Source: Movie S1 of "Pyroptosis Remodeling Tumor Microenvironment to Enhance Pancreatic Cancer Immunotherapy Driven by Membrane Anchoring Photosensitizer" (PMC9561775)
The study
The authors work with TBD-3C, a membrane-targeted photosensitizer that is activated by light (photodynamic therapy). They test what it does to mouse pancreatic cancer cells, and how immune cells and tumours in mice respond to the treatment.

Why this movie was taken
It is one of two real-time recordings of cell shape, one for each of two mouse pancreatic cancer lines, KPC and Panc02. The file does not say which line this is; from the order in the text it is probably KPC. Cells were treated with TBD-3C (10 µM) and illuminated on a Leica SP8 confocal microscope (the methods say white light, but give 405 nm, 8%). Single greyscale transmitted-light panel, with no fluorescent marker shown. The clock at top left is the time of day, from 10:28:41 AM to 4:11:41 PM (343 min), about 1 min per frame. Scale bar 25 µm. When illumination began relative to the first frame is not stated.

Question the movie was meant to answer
Does the shape of the cells change after TBD-3C treatment under light, and if so, how and when?

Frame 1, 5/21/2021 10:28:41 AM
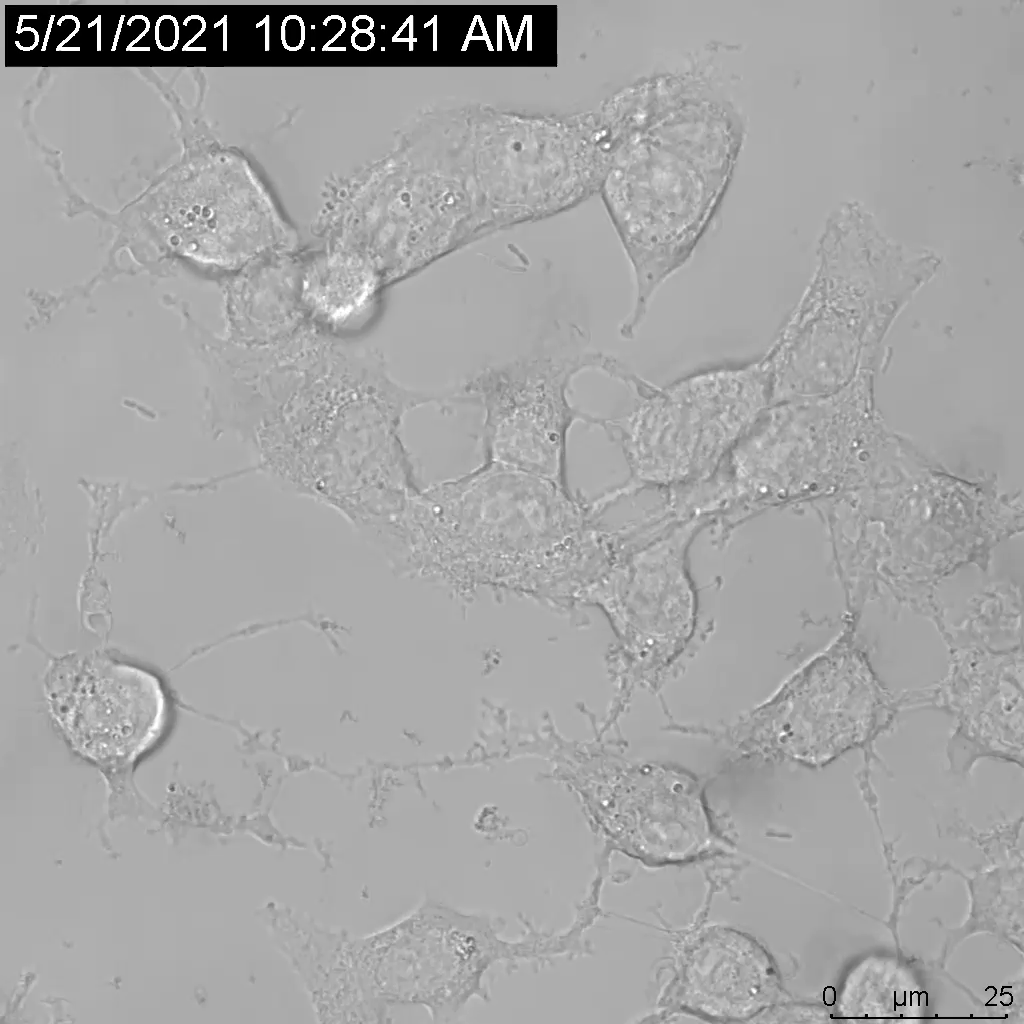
These are mouse pancreatic cancer cells, probably KPC, adherent epithelial-type tumour cells that hold their shape by balancing actin-myosin tension against adhesion to the glass and to neighbours. Their plasma membrane keeps water and ions in check, and that barrier is what the experiment attacks: TBD-3C sits in membranes and, when lit, should generate reactive oxygen species that oxidise lipids and proteins right there. In other cells, such damage can lead to blebbing, osmotic swelling and lysis, or to apoptotic shrinkage, so the way shape changes will hint at the kind of death.

For now the cells look largely intact. Most are flattened and joined in chains and small islands, with sharp cell borders, nuclei with visible nucleoli, and granular cytoplasm holding small vesicles or lipid droplets; no cell shows a large, clear membrane balloon. A few cells stand taller and rounder, bright-edged in this unlabelled image, and could be dividing, loosely attached or already stressed. Several cells trail long, beaded, branching strands, probably retraction fibres left as their edges pulled back. That may be ordinary migration or an early response to treatment; since the start of illumination is not stated, this frame cannot be taken as an untreated baseline.

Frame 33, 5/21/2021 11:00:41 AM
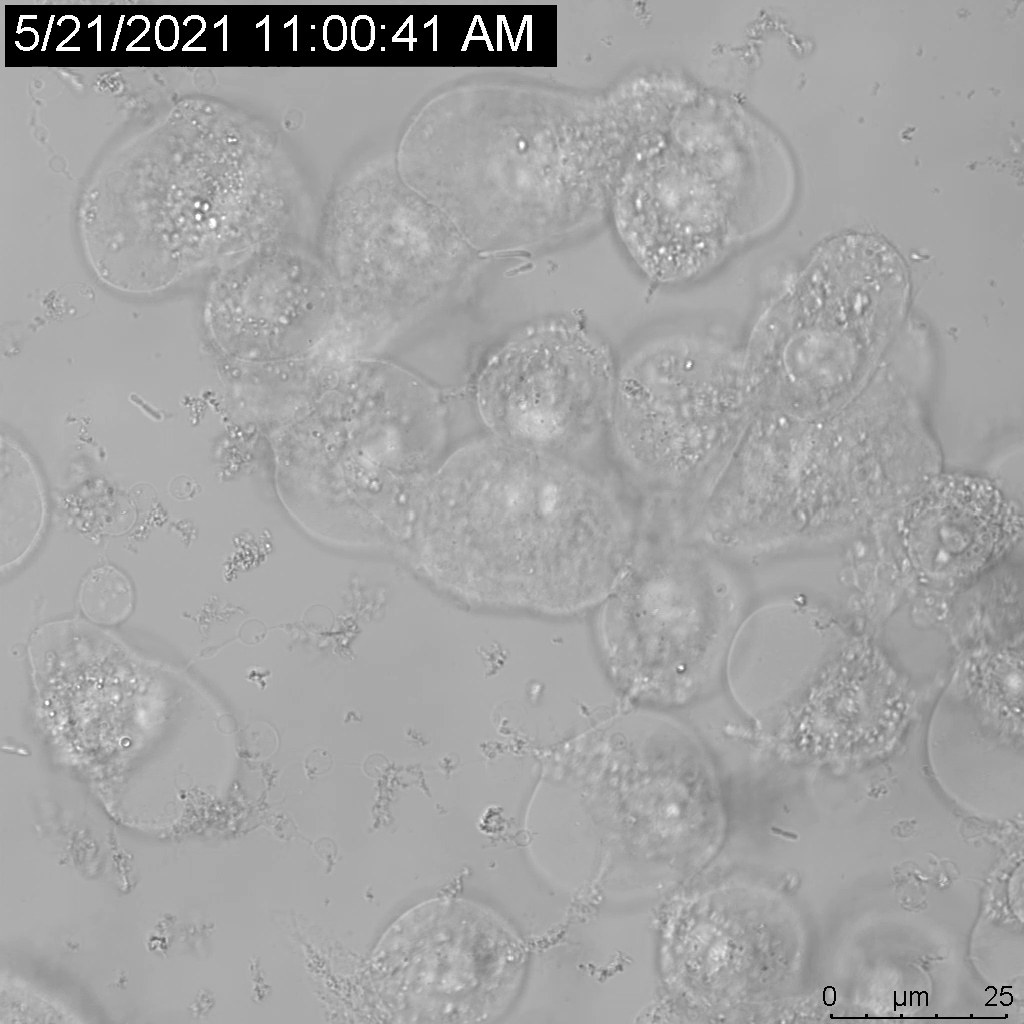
The cells have lost control of their volume: within about half an hour nearly all of them change from spread and angular to swollen and rounded, many carrying large, clear membrane balloons. Tiny blebs dot the thin processes by 10:31, the cell below the island raises the first large balloons at 10:34 to 10:35, and by 10:42 blebs or balloons stand on cells across the field. They expand quickly until about 10:49, then more slowly. The near-synchronous onset suggests shared damage crossing a threshold.

Probably the oxidised or pore-ridden plasma membrane lets ions in and water follows, lifting membrane off a weakened actin cortex. The lower-left cell shows the cortex failing: several separate blebs appear around it from 10:38 and merge into one envelope by about 10:49, as if the anchors between them gave way. The balloons hold no visible granules, so organelles stay behind with the cell body. The thin processes swell into strings of clear vesicles by 10:52. Nuclei show brighter patches from 10:32, but these come with a focus shift and may be nucleoli.

This looks lytic, such as oncosis or pyroptosis, rather than classical apoptotic shrinkage and fragmentation; shape alone cannot identify gasdermin pores or prove that membranes have ruptured.

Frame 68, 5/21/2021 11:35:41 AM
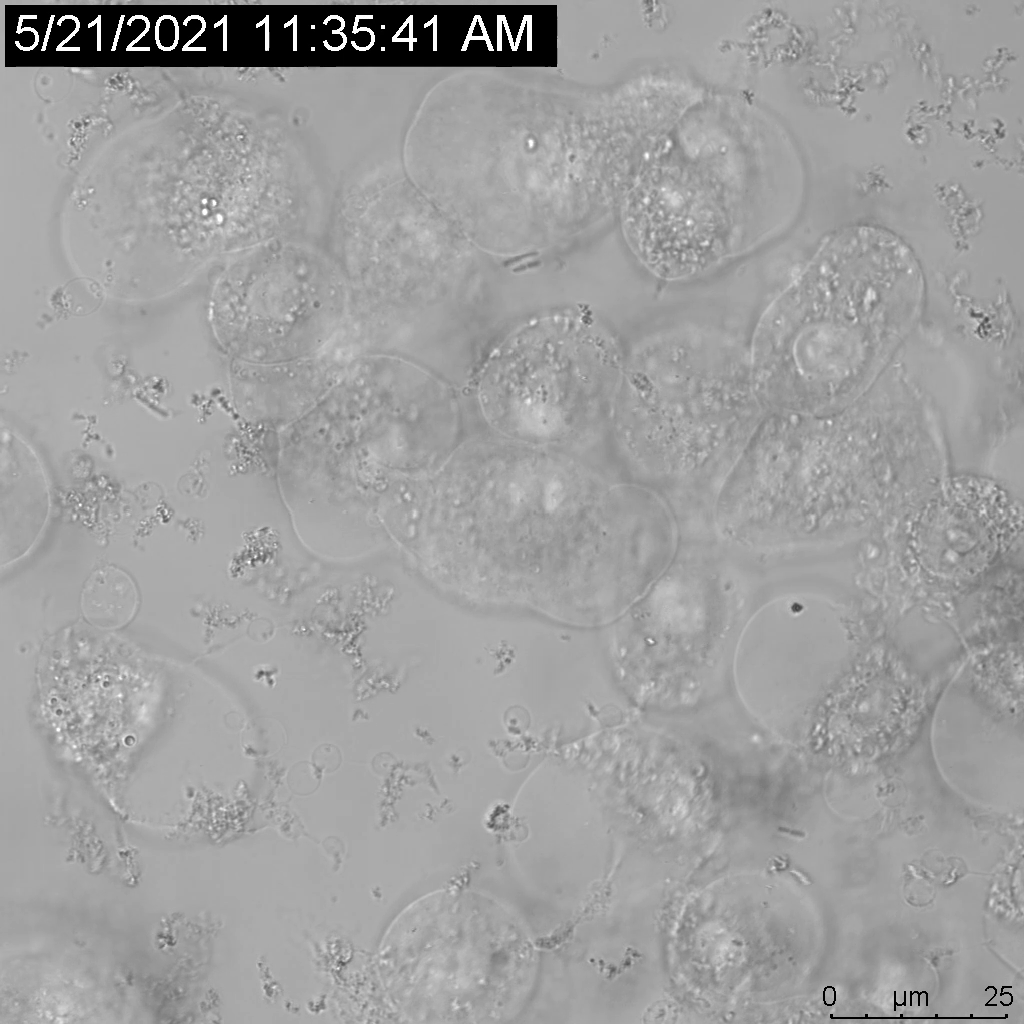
The cells have moved from rapid swelling to a slow phase: over 35 minutes most keep their ballooned outlines, but a few still gain volume. The upper-left cell widens by about 3 µm on its outer side, where a granule-free zone spreads. The large cell in the middle of the island, already swollen, raises a new clear balloon only from about 11:22, so onset differs between cells even though the first wave was nearly synchronous. Probably ion and water entry is slowing as membrane tension rises, or as leakage dissipates the gradients that drive it.

The balloons neither retract nor visibly burst. Healthy blebs usually pull back within minutes as actomyosin reassembles beneath them, so cortical repair has probably failed. Many granules hold almost the same arrangement, suggesting stalled transport, perhaps from ATP loss. The elongated cell's nucleus keeps a distinct outline, and no cell fragments, which still favours lytic injury. Fading edges fit further cytoplasmic dilution or leakage, though cells rising out of focus could contribute.

Granular clumps settle between the cells from 11:11, arriving whole out of the medium within a minute or two, so these are not fragments that the adjacent cells have just shed.

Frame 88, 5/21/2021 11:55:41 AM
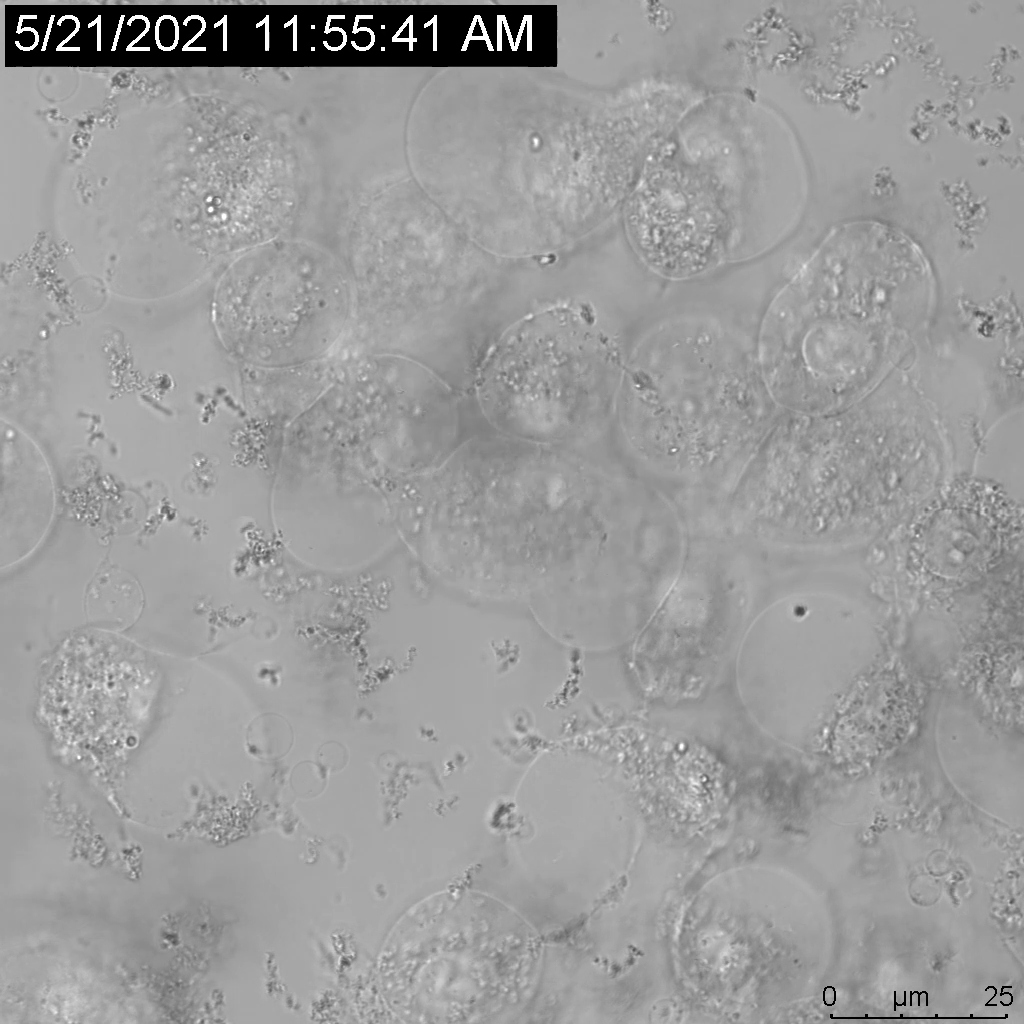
The cells are still slowly taking on water, and the late-responding cell in the middle of the island is the clearest case. Its clear balloon grows steadily over these 20 minutes, bulging outward and over the neighbouring cell, while its granules stay behind in the cell body. Continued expansion means this cell's membrane can still sustain a pressure or osmotic difference, so any leak is probably selective, passing ions and water faster than large proteins. Full rupture would be expected to stop growth or collapse the balloon, and none collapses here.

Several others still expand too: the upper-left balloon and the one at the outer end of the upper chain each gain another 1 to 2 µm, and the elongated cell broadens and carries a small bleb beside its still sharply outlined nucleus. The cell below the island is the exception. Its balloon peaks at about 11:47 and its edge then stops and begins to creep back, perhaps because its membrane now lets larger solutes out. Its granular cytoplasm and that of the lower-left cell look more compact beside the balloon, perhaps as a collapsing cytoskeleton and organelle mass separate from fluid, though focus drift may contribute. The cells do not re-spread, so there is no sign of recovery.

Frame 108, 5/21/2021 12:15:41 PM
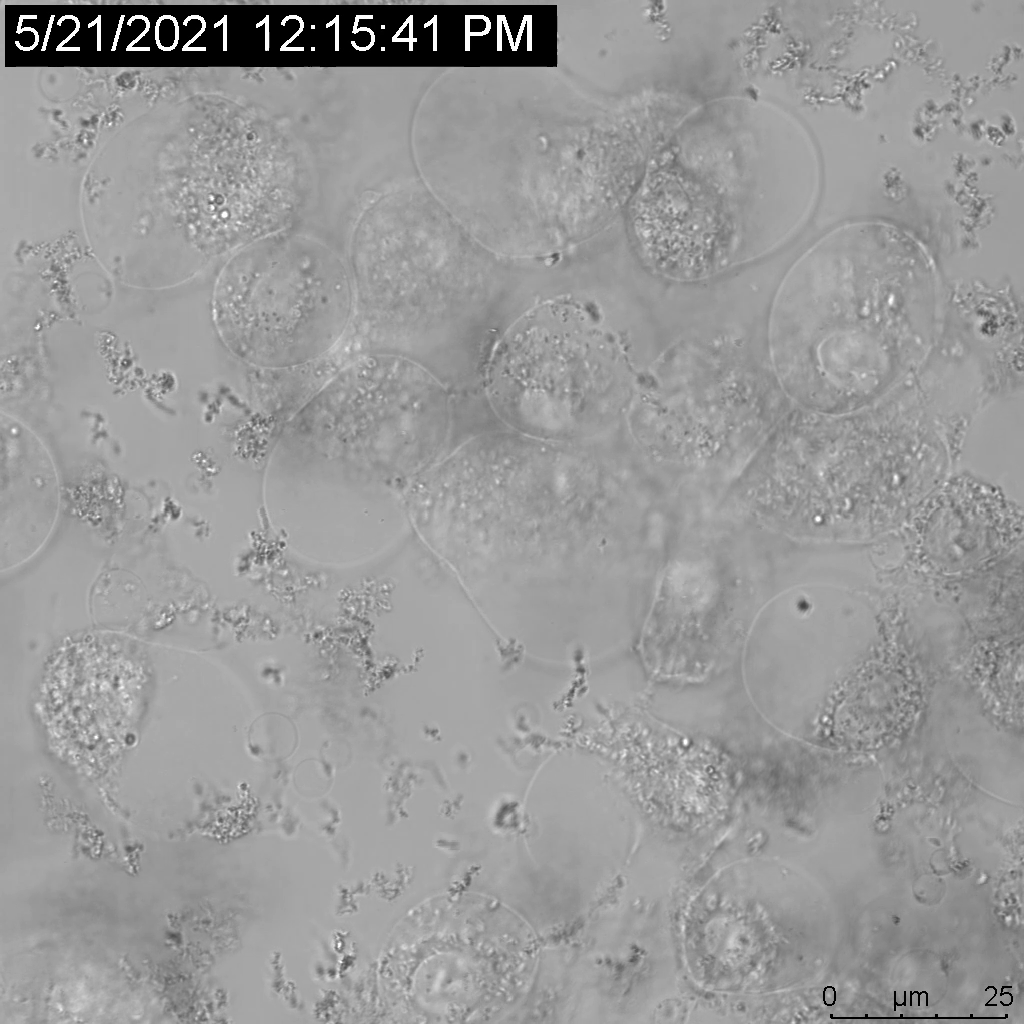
The cells now diverge: some balloons stop growing and begin to shrink while others still expand. The upper-left balloon, which had widened since the first wave, reverses at about 12:02 and its outer edge draws in by about 3 µm by 12:15. The balloon of the cell below the island retreats by a further 1.5 µm. A turn from inflation to shrinkage within a minute or two is probably a membrane lesion growing large enough to pass proteins, so the osmotic drive is lost. No dye marks leakage, so this remains a guess.

The reversal comes with a mechanical jolt. Between 12:00 and 12:02 the island's cells, the cells beside it and the upper-left cell shift by up to half a micrometre, while debris between cells stays put; one cell yielding or coming off an attachment could push or release those touching it. The round cell at the island's right side changes at this step, its granules rearranging, but a smooth rim remains, so rupture is not shown.

The late-responding cell next to it still inflates. The cleft between its balloon and cell body disappears, leaving one broad contour, so membrane has probably peeled further from the cortex or been drawn in from folds. The elongated cell also becomes rounder, its small bleb no longer distinct but its nucleus still outlined.

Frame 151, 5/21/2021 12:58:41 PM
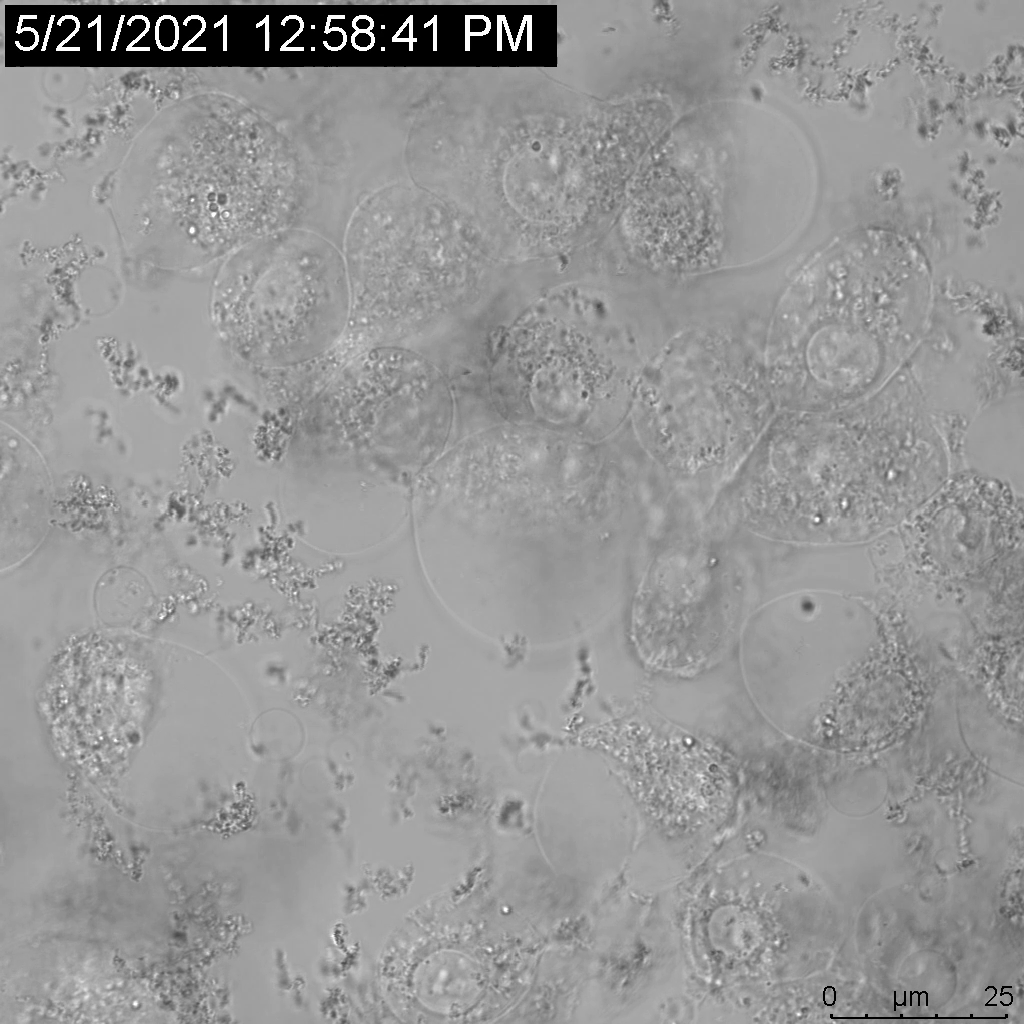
The cells are passing one by one from inflation to slow shrinkage, while their nuclei stay in place. The upper-left balloon draws in by nearly another 4 µm, the one below the island by about 2 µm, and the lower-left balloon stops expanding at about 12:33 and begins to creep inward. These turns come at different times while nearby debris holds still, so a shared focus drift cannot explain them. Probably each membrane in turn becomes leaky enough to release protein and the water it holds.

Sudden steps again affect cells in touching groups. At 12:20 the elongated cell and its neighbours shift by up to about 1 µm within a minute, at 12:22 the island's centre moves, and at 12:33 two cells of the upper chain jump together by about 0.7 µm. Attachments giving way or brief pressure release could do this. In the upper chain the large balloon's edge fades in that same minute and the granular body and nucleus come into view, but the rim is still there at 12:58 at nearly the same place. This cell has therefore tilted or settled, not burst.

The late-responding cell still holds pressure. Its balloon rounds up as its stretched edge comes free of a tether, which fits membrane tension with little cortical or adhesive restraint. Nuclei show no fragmentation, arguing against classical late apoptosis.

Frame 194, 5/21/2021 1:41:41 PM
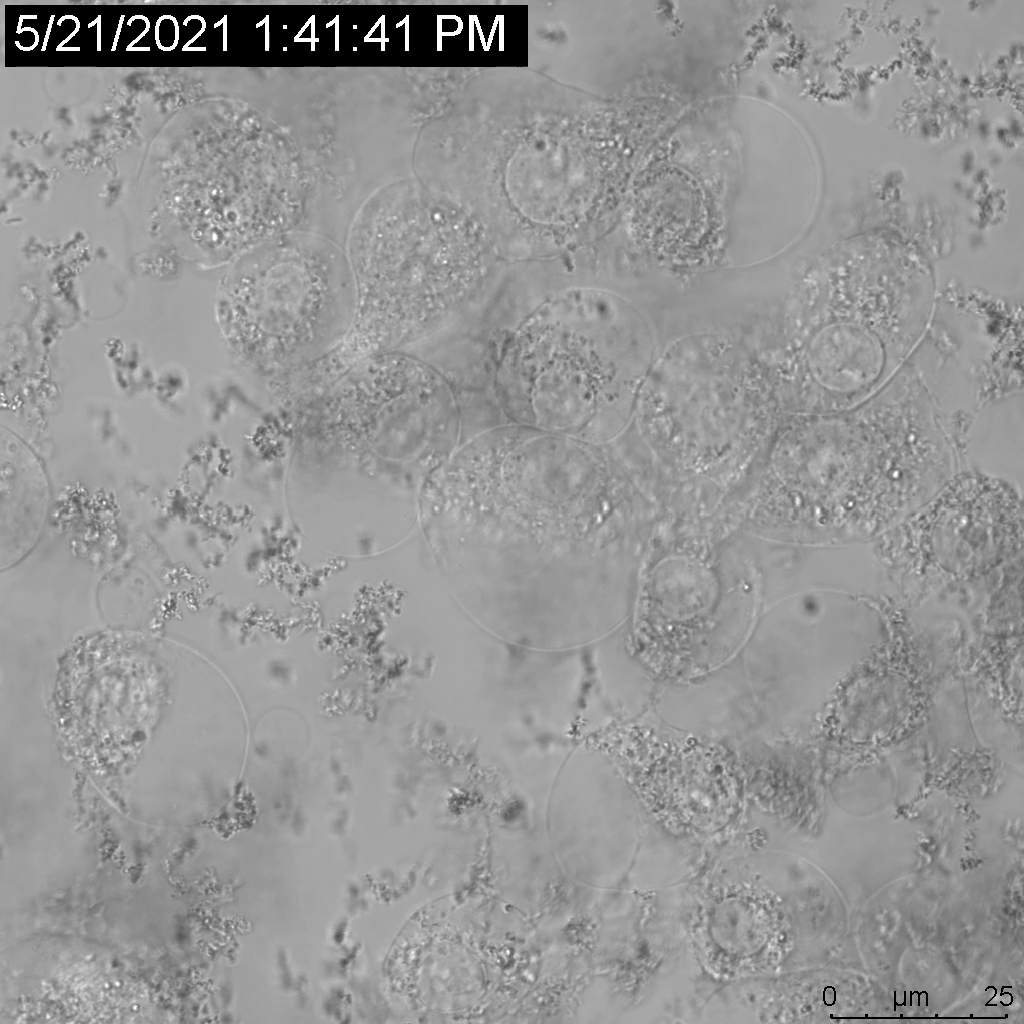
Most balloons have stopped growing and several are shrinking, so the swollen state is slowly giving way. The upper-left balloon draws in by about another 4 µm over these 43 minutes, until its outer edge lies almost against the granular body and the clear zone is nearly gone. The lower-left balloon loses about 1.5 µm and the one below the island about 1 µm. This gradual retreat, far slower than an active bleb retraction or a burst, fits protein and water seeping through a leaky membrane.

The late-responding cell's balloon, still holding pressure at 12:58, steps back by 1 to 2 µm at 1:02 as its cell body and two neighbours shift together by more than half a micrometre. After that it holds a nearly constant contour. Its inflation has probably ended too, either because ions have equilibrated or because the membrane yielded a little and found a new balance. Granules keep much the same arrangement and no cell re-spreads, which fits a dead or energy-depleted cytoplasm.

Nuclei remain whole and rounded, now clearly outlined in the late-responding cell, the elongated cell and the upper chain, again unlike apoptotic fragmentation. Their sharper outlines appear across the field together at about 1:39, so a focus shift explains them better than a nuclear change.

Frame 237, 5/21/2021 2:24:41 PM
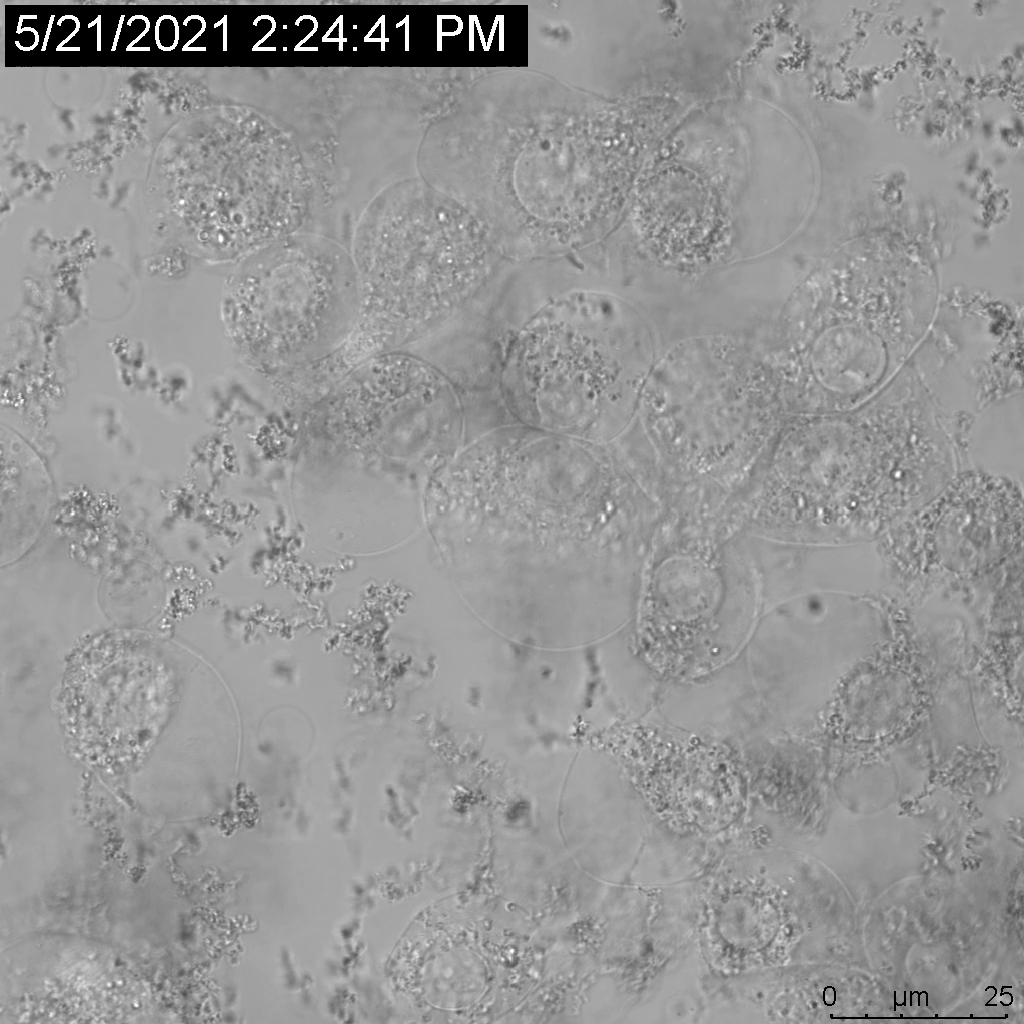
The cells remain in a post-swelling state in which none re-spreads, raises a new balloon or visibly bursts, but some balloons keep losing volume. The balloon at the outer end of the upper chain joins them: its cell shifts by about half a micrometre at 1:40, and over these 43 minutes the balloon's edge then draws in by about 2 µm. The late-responding cell's balloon keeps nearly the same size, with nucleus and granules close to where they were, and the upper-left balloon has almost nothing left to lose, so its edge barely moves.

The lower-left cell's balloon edge creeps inward by about 1.7 µm, at much the same slow pace as before, while staying smooth and continuous. Healthy cells typically retract blebs within a minute or two by actomyosin contraction, so this much slower movement fits seepage through a leaky membrane, or slow loss of osmotically active proteins, better than repair. Its steadiness makes a focus change an unlikely cause.

The nuclei stay whole, and several keep distinct outlines, so apoptotic fragmentation is still not visible. A long-lasting envelope does not show that the cells are alive, since permeabilised membranes can hold their shape.

